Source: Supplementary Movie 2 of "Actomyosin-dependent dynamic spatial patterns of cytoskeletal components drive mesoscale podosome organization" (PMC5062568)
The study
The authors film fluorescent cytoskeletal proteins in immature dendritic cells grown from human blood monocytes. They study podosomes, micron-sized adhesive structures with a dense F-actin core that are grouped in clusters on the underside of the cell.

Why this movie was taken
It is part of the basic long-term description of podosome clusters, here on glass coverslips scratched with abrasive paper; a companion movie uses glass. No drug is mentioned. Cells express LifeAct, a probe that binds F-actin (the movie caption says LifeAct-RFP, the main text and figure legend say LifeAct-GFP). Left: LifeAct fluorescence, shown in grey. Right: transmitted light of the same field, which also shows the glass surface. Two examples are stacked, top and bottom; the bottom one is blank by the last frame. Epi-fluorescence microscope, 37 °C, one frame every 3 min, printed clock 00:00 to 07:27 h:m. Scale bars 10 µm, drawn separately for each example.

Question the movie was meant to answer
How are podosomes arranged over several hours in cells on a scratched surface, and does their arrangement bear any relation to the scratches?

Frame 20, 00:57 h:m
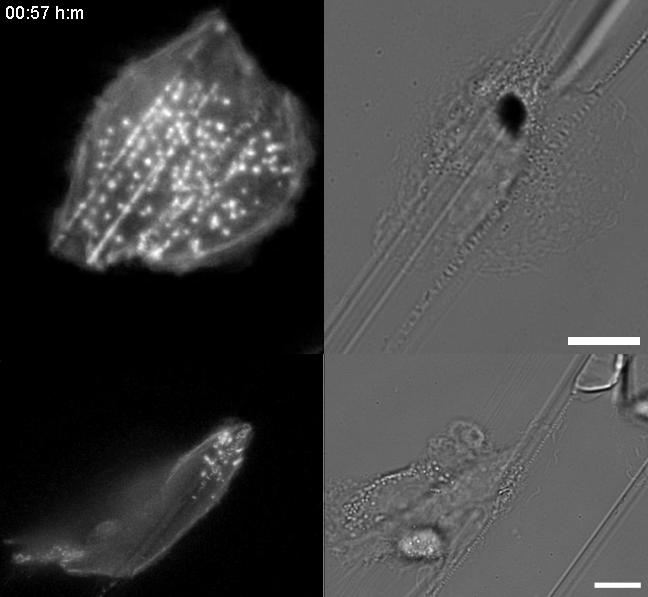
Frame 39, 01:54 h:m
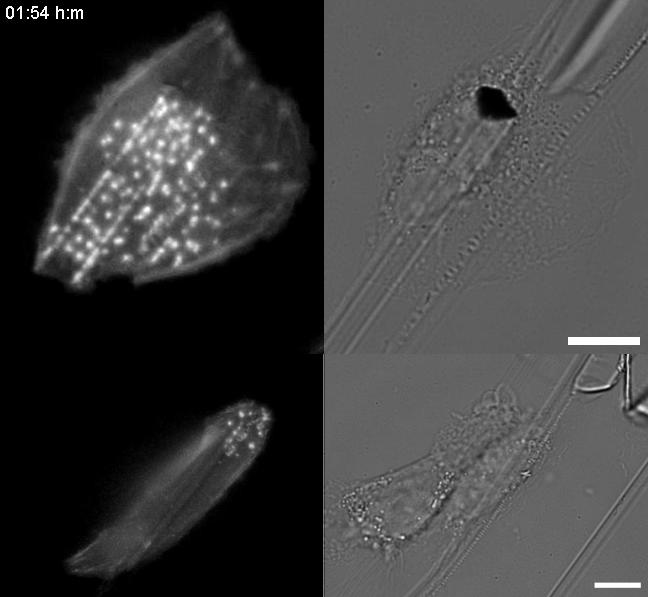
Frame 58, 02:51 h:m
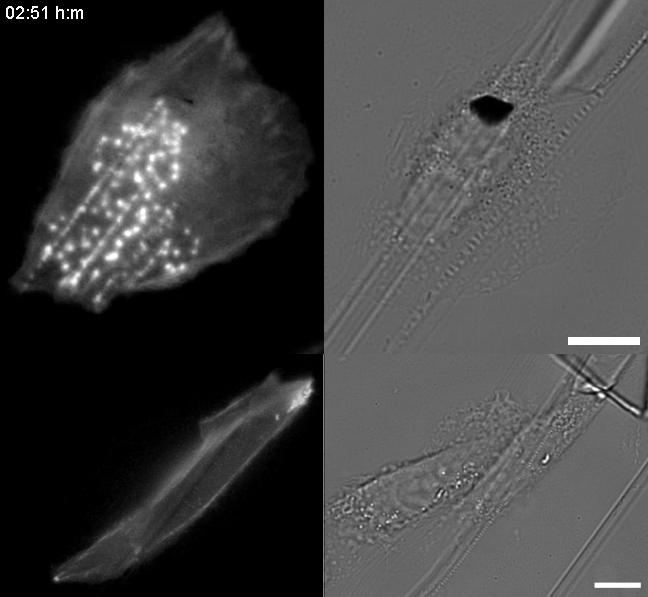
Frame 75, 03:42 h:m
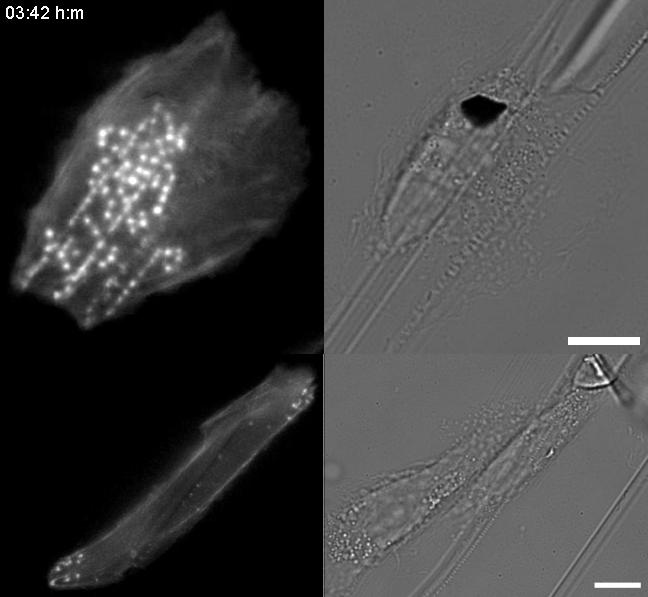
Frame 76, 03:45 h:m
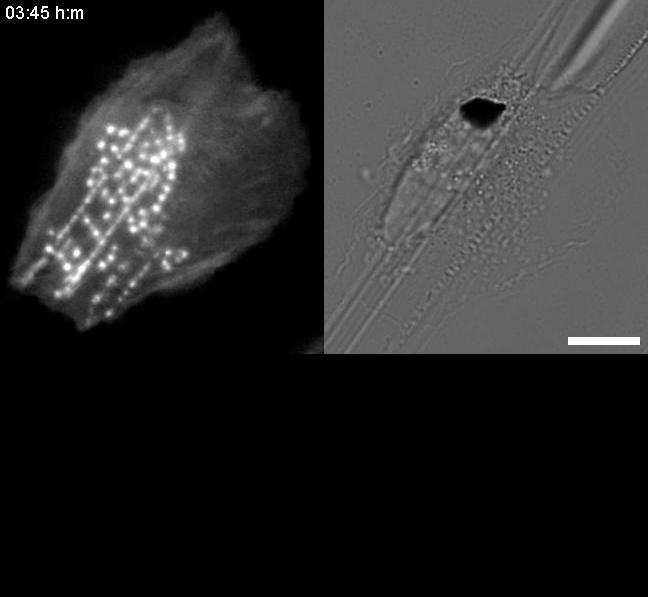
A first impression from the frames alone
Actin on grooves alternates between separate beads and nearly continuous lines, while adjacent cores stay round. Seen: the same two rows alternate between strings of dots and narrow, nearly continuous lines up to about 20 µm long, sometimes within one 3 min interval, while neighbouring cores remain round and sharp. Established: other cells can form linear invadosomes along collagen fibres. Inference: a groove may convert podosomes from point-like to linear actin organisation, or pack small cores below the resolution of epi-fluorescence. Membrane folded into the groove would also brighten a line, but would not easily explain the switching.

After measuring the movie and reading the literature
Podosomes in scratches form restless beaded lines
Where a dendritic cell sits over scratches in glass, its actin adhesion dots crowd into thin beaded lines whose beads rearrange within minutes while dots beside them mostly stay put, a behaviour the authors themselves described as cores often fusing and splitting.

The decisive tests, a membrane dye, a focal series and live super-resolution, do not exist for this movie, so the nature of the lines cannot be proved. Two parts of the first reader's claim came out against it: unbroken stretches reach at most 10.7 µm from frame 20, not 20, and bead contrast forms one broad distribution, not two alternating states.

What is seen: dendritic cells probe a surface with podosomes, dots of dense actin. In the upper cell, podosomes on two scratches form thin beaded rows. In both rows the bead pattern keeps a correlation of only 0.32-0.60 over one 3-min frame, while sixteen off-row lanes keep 0.72-0.86. Noise cannot explain it, nor can stage drift. Focus explains part of the sudden jumps (rho 0.35) but not the overall contrast.

Beaded rows appear in three of three other cells on scratched glass and not, by eye, in the flat-glass movie. One apparent fourth cell is the first cell of Movie 11 again. The faster pattern loss repeats in two of these three: Movie 11 cell 1 (0.17 and 0.20 on two rows) and Movie 12 cell 2 after washout (0.22 against 0.65-0.72). It fails in Movie 11 cell 2, where the row's 0.48 lies within its lanes' range. Total: three of four cells.

The best explanation, inferred, is ordinary podosomes crowded into a one-dimensional track, where they drift, elongate and appear to merge and split. At 15 s per frame, bead tracks meet and part. Cores of the apparent width measured here would blur into a near line at about 1 µm spacing, though measured bead spacing is 1.8-1.9 µm, so elongation or unresolved cores must be assumed. Simple sliding is not shown at 3 min. Super-resolution images of fixed cells show cores flanked by vinculin, but another shows nearly continuous lines, so linear actin in places is not excluded.

The authors knew: their published reply says that cores in scratches are often elongated, almost fuse, slide, and are 'often fusing and splitting'. Fig. 1b shows this cell and Fig. 5 gives kymographs along scratches. Linear invadosomes on collagen are known, and osteoclast cores that look fused resolve into separate ones. What remains is an unplotted comparison of persistence on and off scratches, in three of four cells, cause untested.

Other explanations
Missing tests that cannot be run here: membrane dye, focal series, live super-resolution, Tks5/Arp2/3, groove profile. 
1. A change to linear, invadosome-like actin: about 12%. For: nearly continuous SIM lines. Against: rows stay beaded and show no second state; vinculin flanks cores in Suppl. Fig. 1d. 
2. Focus alone: about 5%. For: jumps partly follow sharpness (rho 0.35). Against: does not explain loss of bead position on the row while cores 1.7 µm away keep theirs. 
3. Membrane or cytosol folded in the scratch: about 4%. Could add a steady floor and lower contrast; would not move beads. No marker. 
4. Light guided or refracted by scratch edges: about 4%. Could smear the row; untested.

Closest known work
Nearest: PMC5062568, the source (passages opened): same cells and behaviour, stated without numbers. Left as new: only the on-row versus off-row persistence comparison. It cites the group's earlier report of podosomes aligning along edges (ref. 16, not found or opened). 
PMC4745666 (opened): type I collagen fibrils reorganise invadosomes into linear ones through DDR1; fibrils, not grooves. 
PMC9255968 (opened): osteoclast sealing-zone cores described as appearing fused in conventional microscopy, resolved as separate cores in islets; same optical lesson, other cell and substrate. 
PMC9329332 (opened): podosomes on micropatterned IgG; no grooves in passages read. 
PMC6858452 (opened): no match for groove or topography terms. 
PMC10202956 (abstract only): model of podosome waves.

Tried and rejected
Two states: no. Unbroken 20 µm lines: no. Focus alone: no, but partial for jumps. Noise: rejected. Drift: corrected, off-row lanes stable. Pure rigid sliding: barely above chance. Went against the faster-loss reading: Movie 11 cell 2, 0.48 against 0.47-0.79; Movie 12 cell 2 before drug, no usable control; Movie 11 cell 1 row b has two lanes at only 0.32-0.34, one possibly on a neighbouring row. Movie 12 kymographs in a check crossed a cut and were replaced by a check. The 10-frame averaging inflates short-lag correlation in Movies 11 and 12. Radon angles and thresholded bar length in a check were unusable; the first script failed on an import.

